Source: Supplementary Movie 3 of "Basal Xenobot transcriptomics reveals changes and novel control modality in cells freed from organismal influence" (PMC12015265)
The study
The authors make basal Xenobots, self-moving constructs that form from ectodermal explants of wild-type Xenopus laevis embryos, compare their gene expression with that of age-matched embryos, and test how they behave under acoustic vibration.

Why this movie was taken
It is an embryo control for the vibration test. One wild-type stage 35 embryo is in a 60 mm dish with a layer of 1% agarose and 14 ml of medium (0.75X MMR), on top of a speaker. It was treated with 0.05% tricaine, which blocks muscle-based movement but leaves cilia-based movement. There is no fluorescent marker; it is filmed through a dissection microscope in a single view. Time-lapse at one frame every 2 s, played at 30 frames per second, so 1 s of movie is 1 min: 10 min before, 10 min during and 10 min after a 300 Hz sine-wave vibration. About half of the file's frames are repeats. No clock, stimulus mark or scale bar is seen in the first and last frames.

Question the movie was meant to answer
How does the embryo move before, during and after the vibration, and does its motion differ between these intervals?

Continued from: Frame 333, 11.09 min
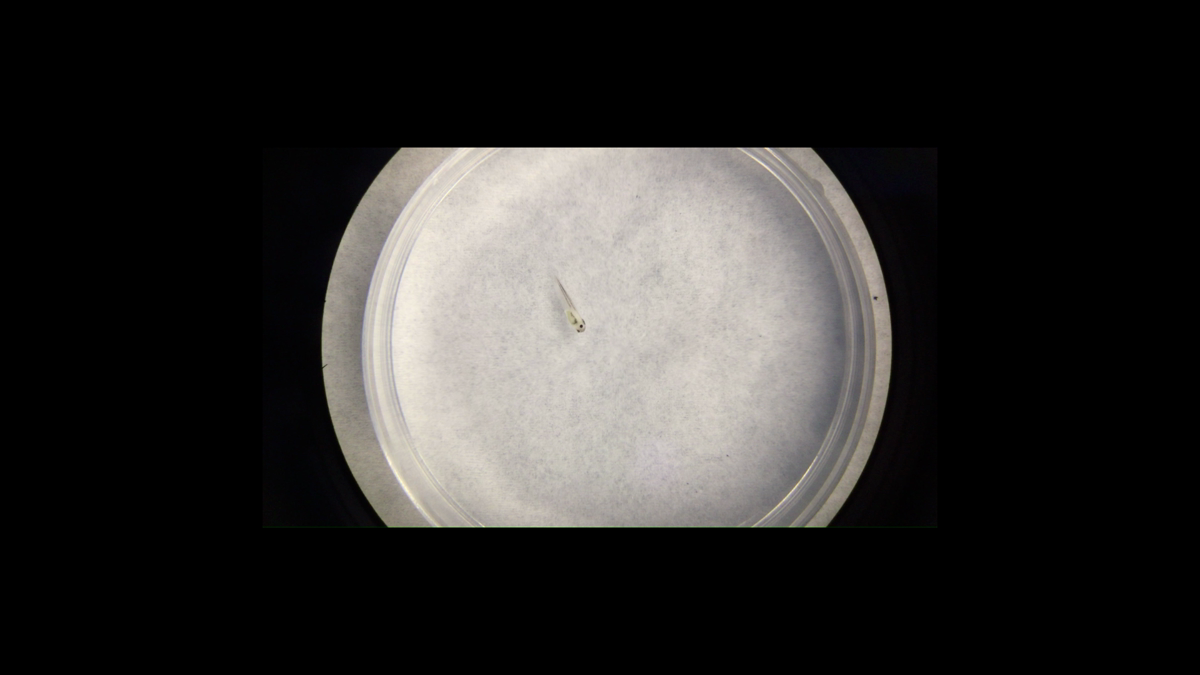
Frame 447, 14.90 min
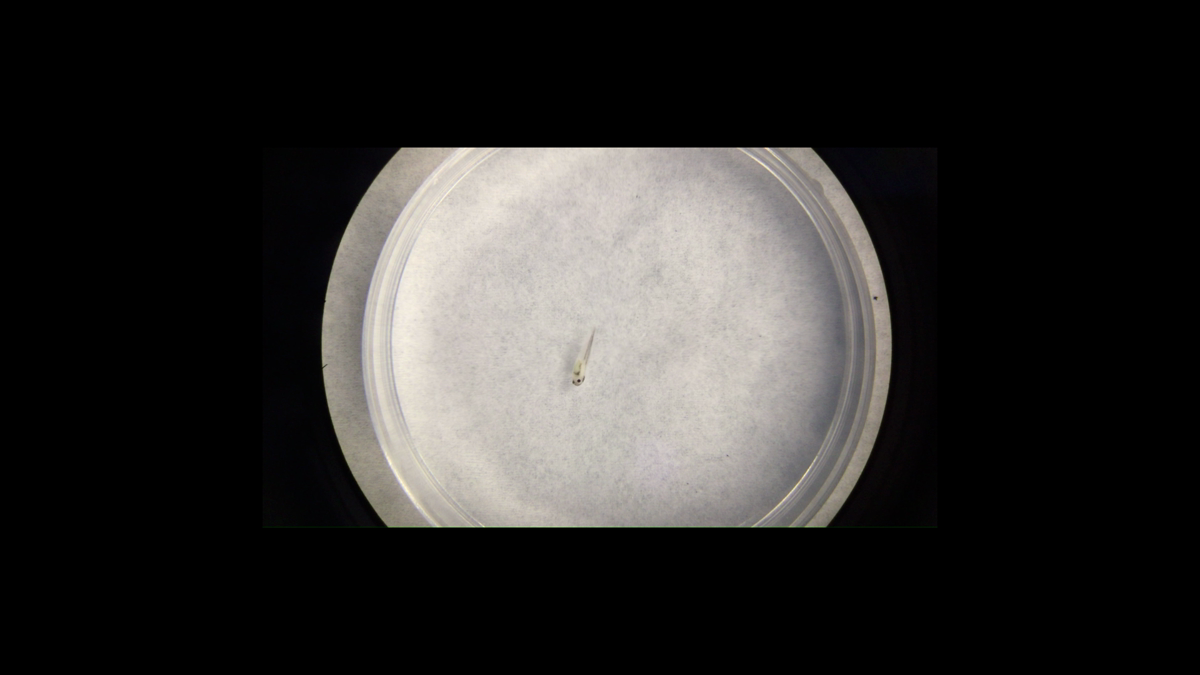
The embryo glides faster and faster in this stretch of vibration, with no sign of muscle use, so the propulsion attributed to its skin cilia persists and probably strengthens. Its head advances about 6.2 mm in 3.8 minutes, near 27 µm/s on average, rising from about 22 to 31 µm/s. That is well above the roughly 16 µm/s late baseline, and the gain of about 3 µm/s per minute is roughly four times the baseline trend.

The heading turns about 44° toward the belly. The turn is quickest early, about 13–14° per minute in the second and third minutes of vibration, then eases to 9–10 while speed keeps rising, so the path curves more gently. Progress is smooth and the tail stays straight.

Vibration may have raised ciliary beat or lowered drag near the agarose, or the shaken medium may be carrying the body. The embryo was already accelerating before onset, so warming or recovery from handling could contribute, but the sharp change of trend at onset is harder to explain that way. Whether speed or turn changes again when the vibration stops will be the useful test.

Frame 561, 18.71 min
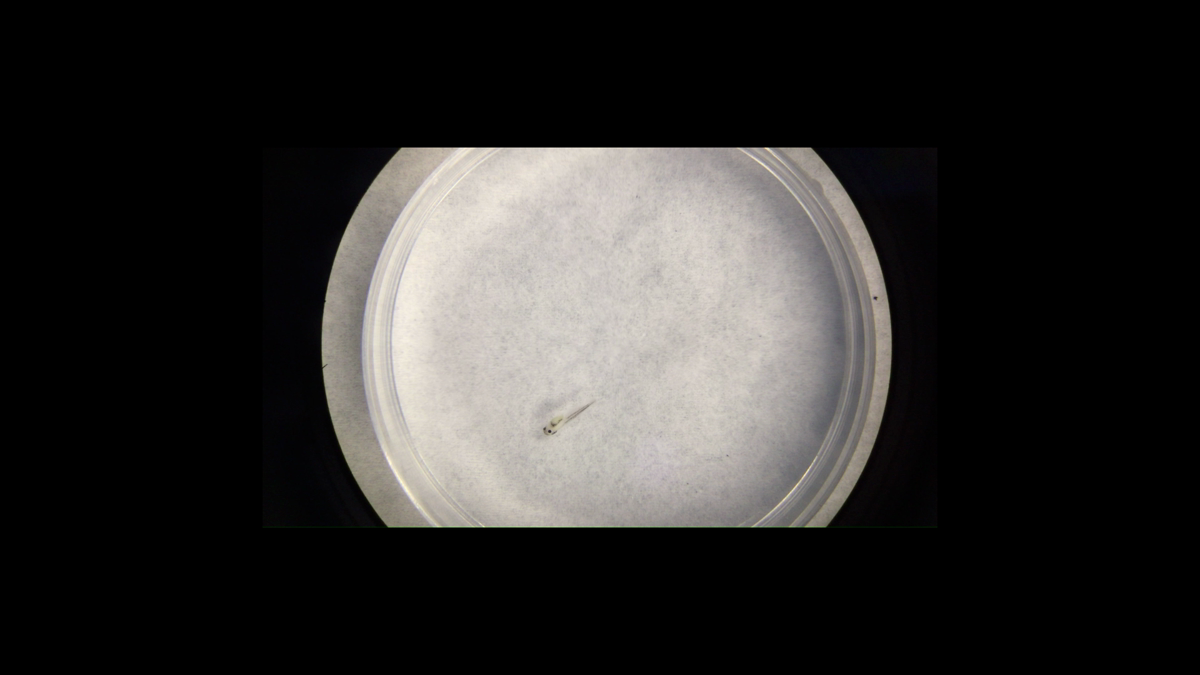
The embryo's glide peaks and then eases while the dish rim still shows the blur of vibration, so the acceleration was not a lasting rise in ciliary output. The head covers about 6.7 mm in 3.8 minutes, near 33 µm/s for the first half and about 27 µm/s for the second. The heading keeps turning toward the belly at an almost constant 10° per minute.

The direction of travel swings through about 40° with the body axis, as expected if the skin cilia push the embryo along its own body, although a swirling current is not excluded. The tail stays straight, with no burst or twitch.

Fading sensory stimulation, depletion of a signal that raises ciliary beat, uneven streaming or spontaneous drift could each explain the slowing; the shadow cannot tell whether ride height has changed, because its separation varies with the body's angle to the lamps. Because slowing began before the end of vibration, my proposed test needs tightening: only a change sharper than this, in speed or in turn, would point to the stimulus.

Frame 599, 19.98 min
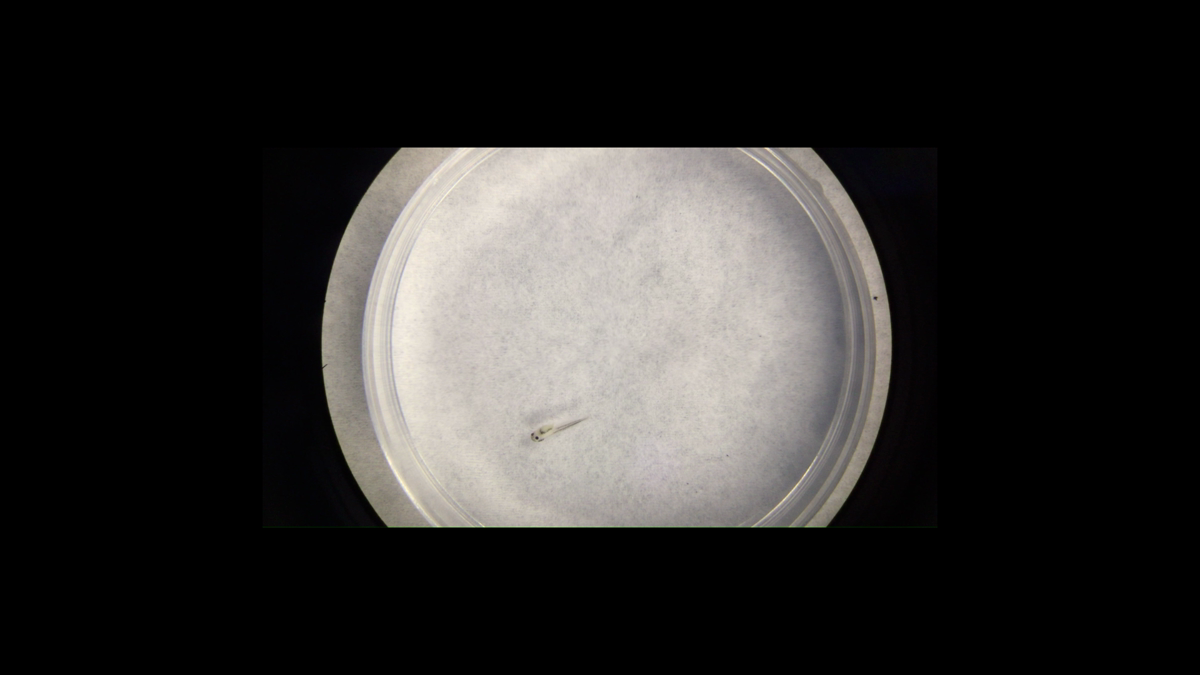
The embryo keeps losing speed as the vibration period nears its expected end, yet its glide does not stop, so ciliary propulsion probably persists at a lower effective thrust or against more drag. The head advances about 1.7 mm in 76 seconds, near 22 µm/s. That is down from about 27 µm/s but still above the late baseline of 16. The slowing is gradual, with no pause or twitch, and the tail stays straight.

The heading still turns about 10° per minute toward the belly while the tail slips dorsally, so the turn persists as forward speed falls and the curve tightens. The two therefore seem partly independent, perhaps because turning reflects thrust asymmetry, whereas advance depends more on total thrust and height above the agarose. The wall is still over 10 mm away, so it probably does not cause the slowing.

For the vibration's end, the reference is now a declining glide near 22 µm/s. Further gentle slowing alone would not show an off-response.

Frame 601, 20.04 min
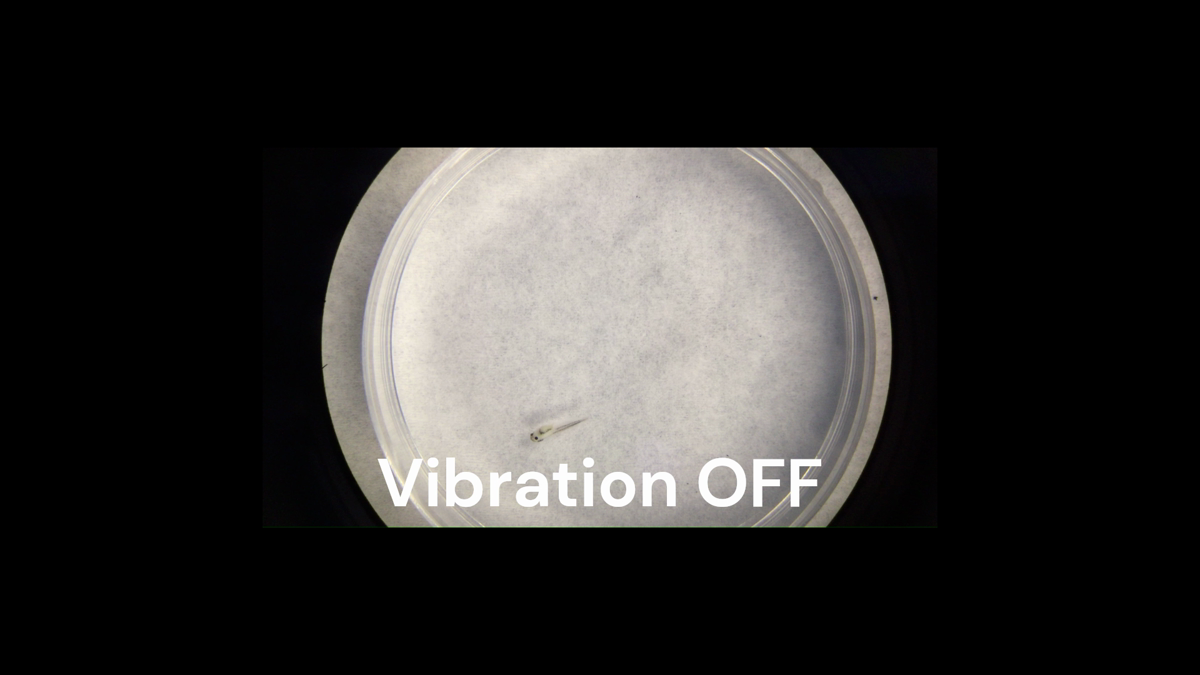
The embryo passes through the end of the 300 Hz stimulus without a visible twitch or lurch. The "Vibration OFF" caption appears within these 4 seconds and the dish rim sharpens again at once, so the shaking lasted the full ten minutes and the rise and fall in glide speed both took place during it.

The head and tail move by no more than about 0.1 mm, close to the 0.09 mm expected at 22 µm/s, and the tail stays straight. The body does not swing off its heading. With tricaine presumably still silencing muscle, no twitch is expected.

A change in ciliary beat, or the loss of any streaming that was helping to carry the body, would be hidden over so short a time. The next minutes must show whether the glide slows more sharply than it already was, or whether the turn changes.

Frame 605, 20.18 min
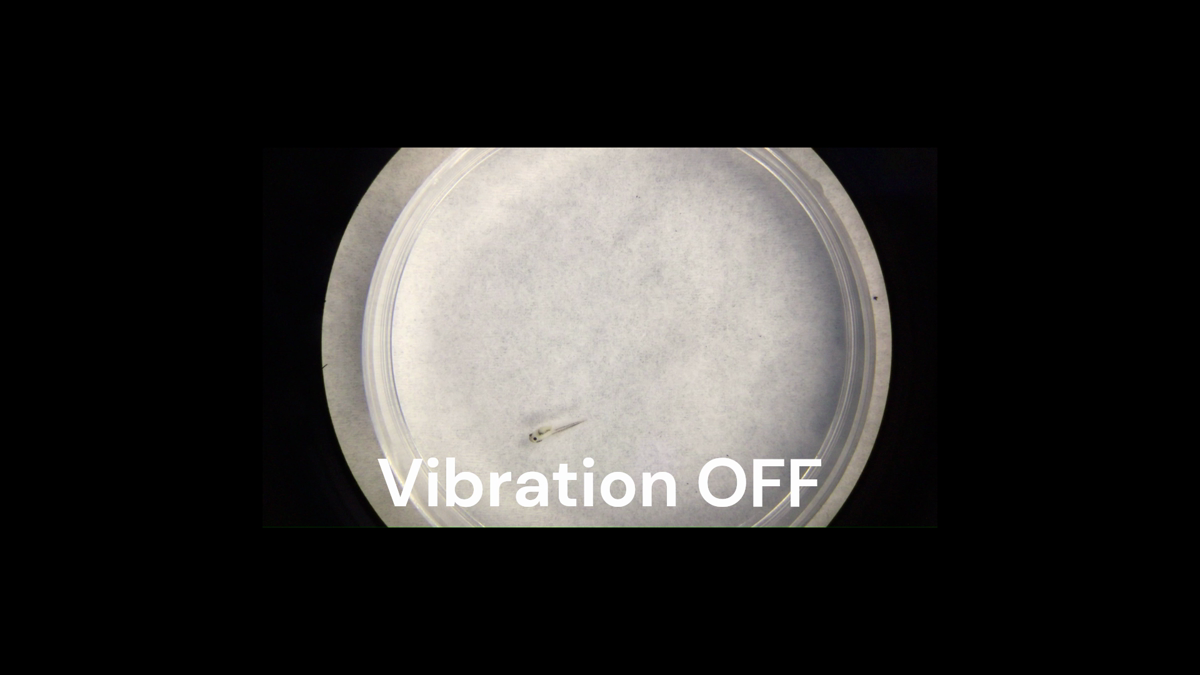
The embryo keeps creeping forward in the first seconds after the vibration stops, so the ciliary propulsion seems not to have switched off with the sound. Its head and tail tip shift together by about 0.1–0.2 mm over 8 seconds, close to the 0.18 mm expected at the pre-offset 22 µm/s. The shift is only one or two times the measurement limit, so it fits continued gliding but cannot show whether the speed changed.

At this size and speed, water viscosity should stop an unpowered body within a second or so, after only a few hundredths of a millimetre. Coasting is therefore a poor explanation, and cilia that are still beating are a better one. Any streaming set up by the speaker could take several seconds to die away and may still contribute. The tail stays straight, with no delayed twitch, as expected under tricaine.

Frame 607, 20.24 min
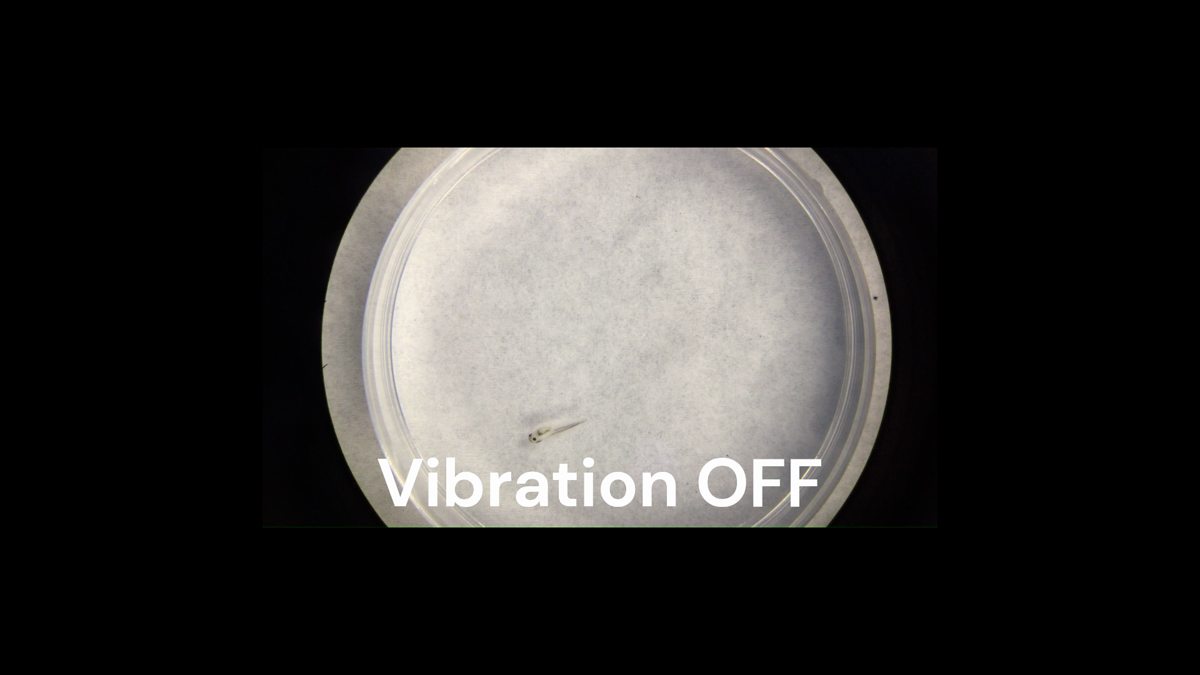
The embryo shows no measurable change over these 4 seconds, about a quarter of a minute after the vibration ended. Its head, belly and tail tip hold their places within measurement error. At the pre-offset 22 µm/s, ciliary gliding would carry it only about 0.09 mm, so continued gliding, a modest slowing and a brief stop would all look alike here.

What the sample does argue against is a large delayed reaction: the tail stays straight and the heading does not jump, as expected with tricaine still silencing nerve and muscle. The dish also stays put, so no handling disturbance has been added at the switch-off. Whether the skin cilia change their drive without the sound can only be judged over the next minute or more, against a glide that was already slowing.

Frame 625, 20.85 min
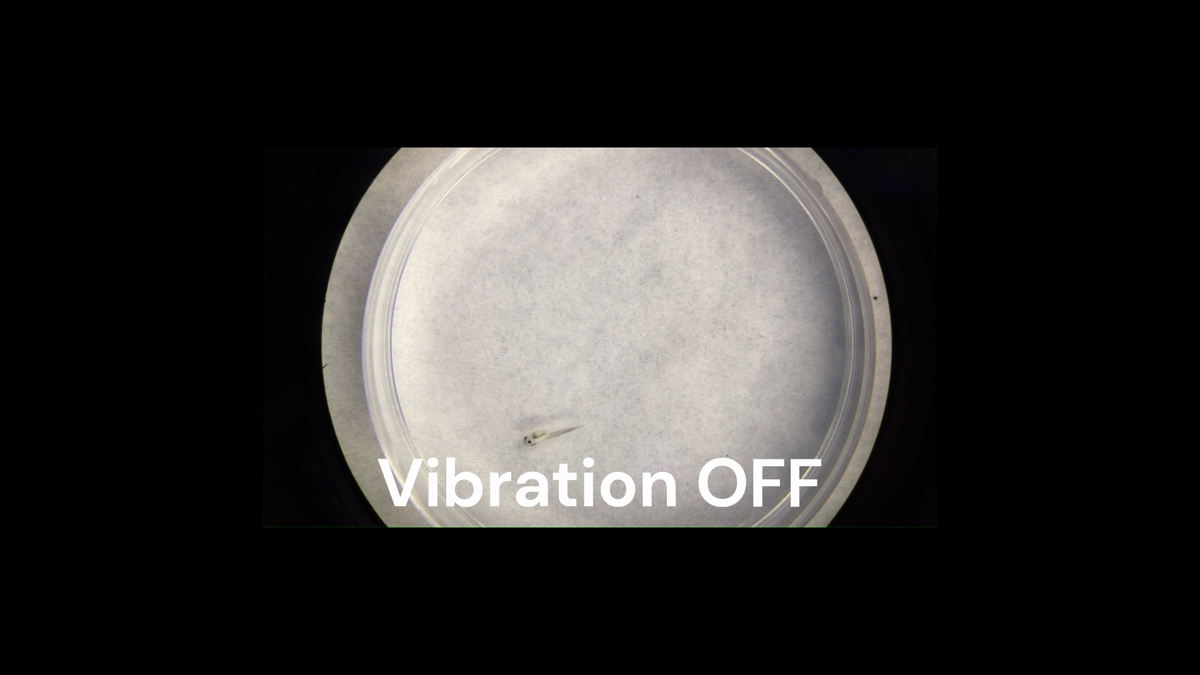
The embryo keeps gliding through the first minute after the vibration, so the skin cilia presumed to drive it do not need the sound, but its turn has weakened sharply. The head advances about 0.6 mm in 37 seconds, near 18 µm/s against 22 in the last minute of vibration, in gradual steps without a pause or surge. The heading turns only about 3° toward the belly, near 5° per minute, about half the 9–10° held until the switch-off. The tail still slips dorsally and stays straight.

The drop in turning falls within about half a minute of the stimulus ending and is sharper than any drift before it, so it is the kind of off-response I asked for. Speed falls less: it steps down slightly and its steep decline nearly stops. The turn and the forward glide therefore respond differently, which fits a stimulus acting on the imbalance of thrust or drag as well as on total thrust. A rotating current set up by the speaker and now dying away would produce the same drop, so this links the turn to the vibration without showing that the cilia sensed it.

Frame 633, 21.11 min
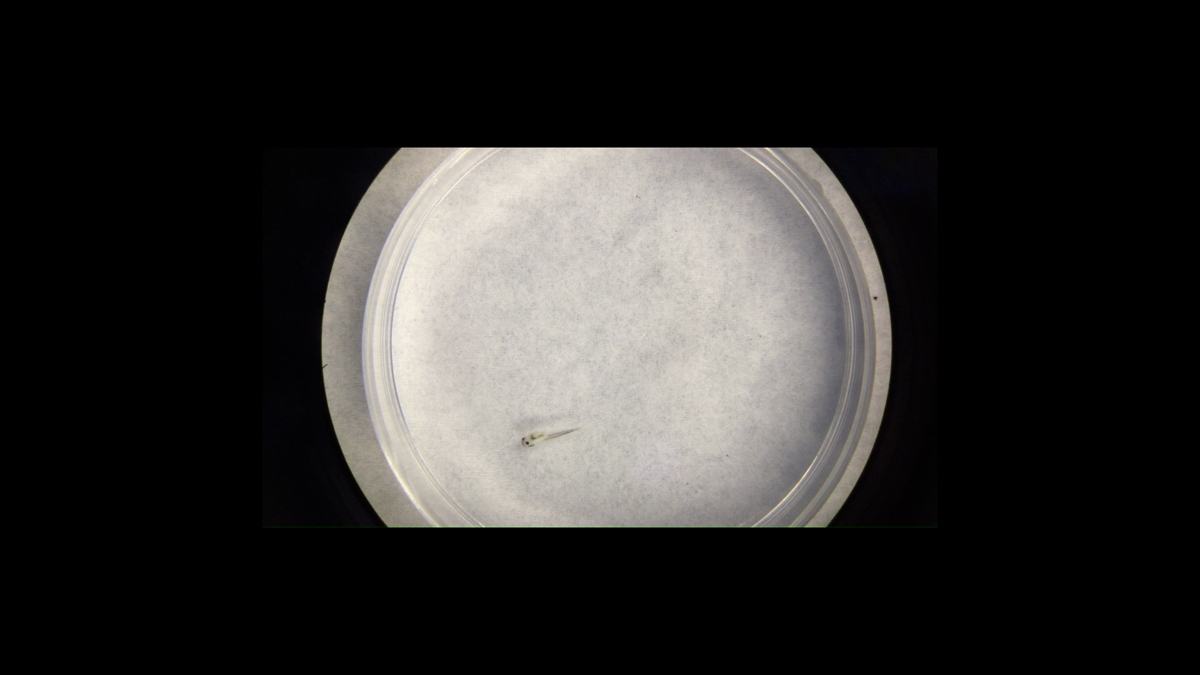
The embryo keeps gliding in the quiet after the vibration, so the skin cilia presumed to drive it show no delayed shutdown. Over about 16 seconds its head creeps forward roughly 0.2–0.3 mm, near 17 µm/s. That matches the pace of the past half minute and is close to the late baseline of 16. The tail slips dorsally by a similar amount and stays straight. The turn toward the belly is only about a degree, in line with the weaker turn since the sound ended rather than with the 2–3° that the rate during vibration would have given.

No lurch or twitch appears, so muscle activity is probably still blocked by tricaine more than a minute after the sound ended. The "Vibration OFF" caption goes away here, but as with the "ON" label this marks no new stimulus, and the embryo does nothing abrupt with it. A slow after-effect on ciliary beat would need several more minutes to detect.

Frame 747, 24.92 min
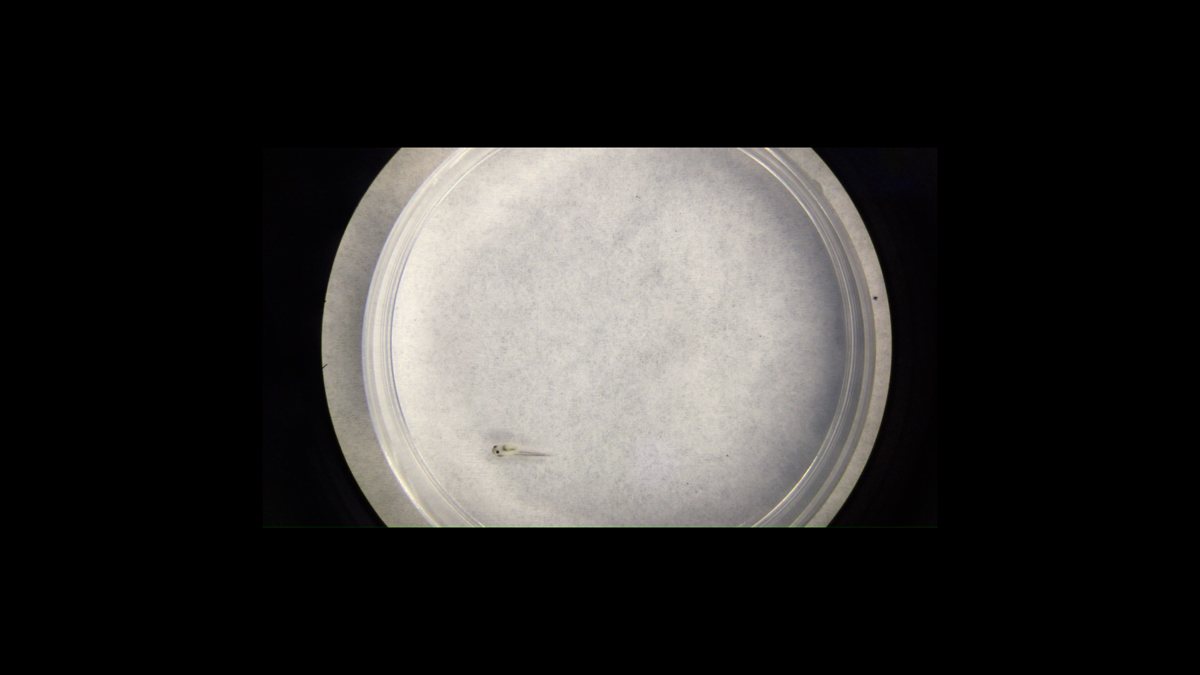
The embryo keeps gliding and settles to a slower, gentler course, as if its presumed ciliary drive has returned near its pre-vibration output. The head advances about 3.6 mm in 3.8 minutes, roughly 16 µm/s, drifting down from about 17 to 15. That matches the late baseline of 16.

The turn toward the belly stays near 5° per minute, the low rate it fell to when the sound stopped, against about 10 in the last minutes of vibration. This is near the rate of the first minutes and below the 9–10 of late baseline. The tail still slips dorsally and stays straight, with no twitch, so the same force imbalance probably persists in weaker form.

Faster gliding and turning thus coincided with the vibration: both climbed away from the baseline trend at onset, and the turn halved at offset and stayed low. That would fit a reversible effect on the cilia, on drag or on the medium around the body. Spontaneous drift also contributes, since speed was rising before onset and falling before offset. One embryo cannot separate these.

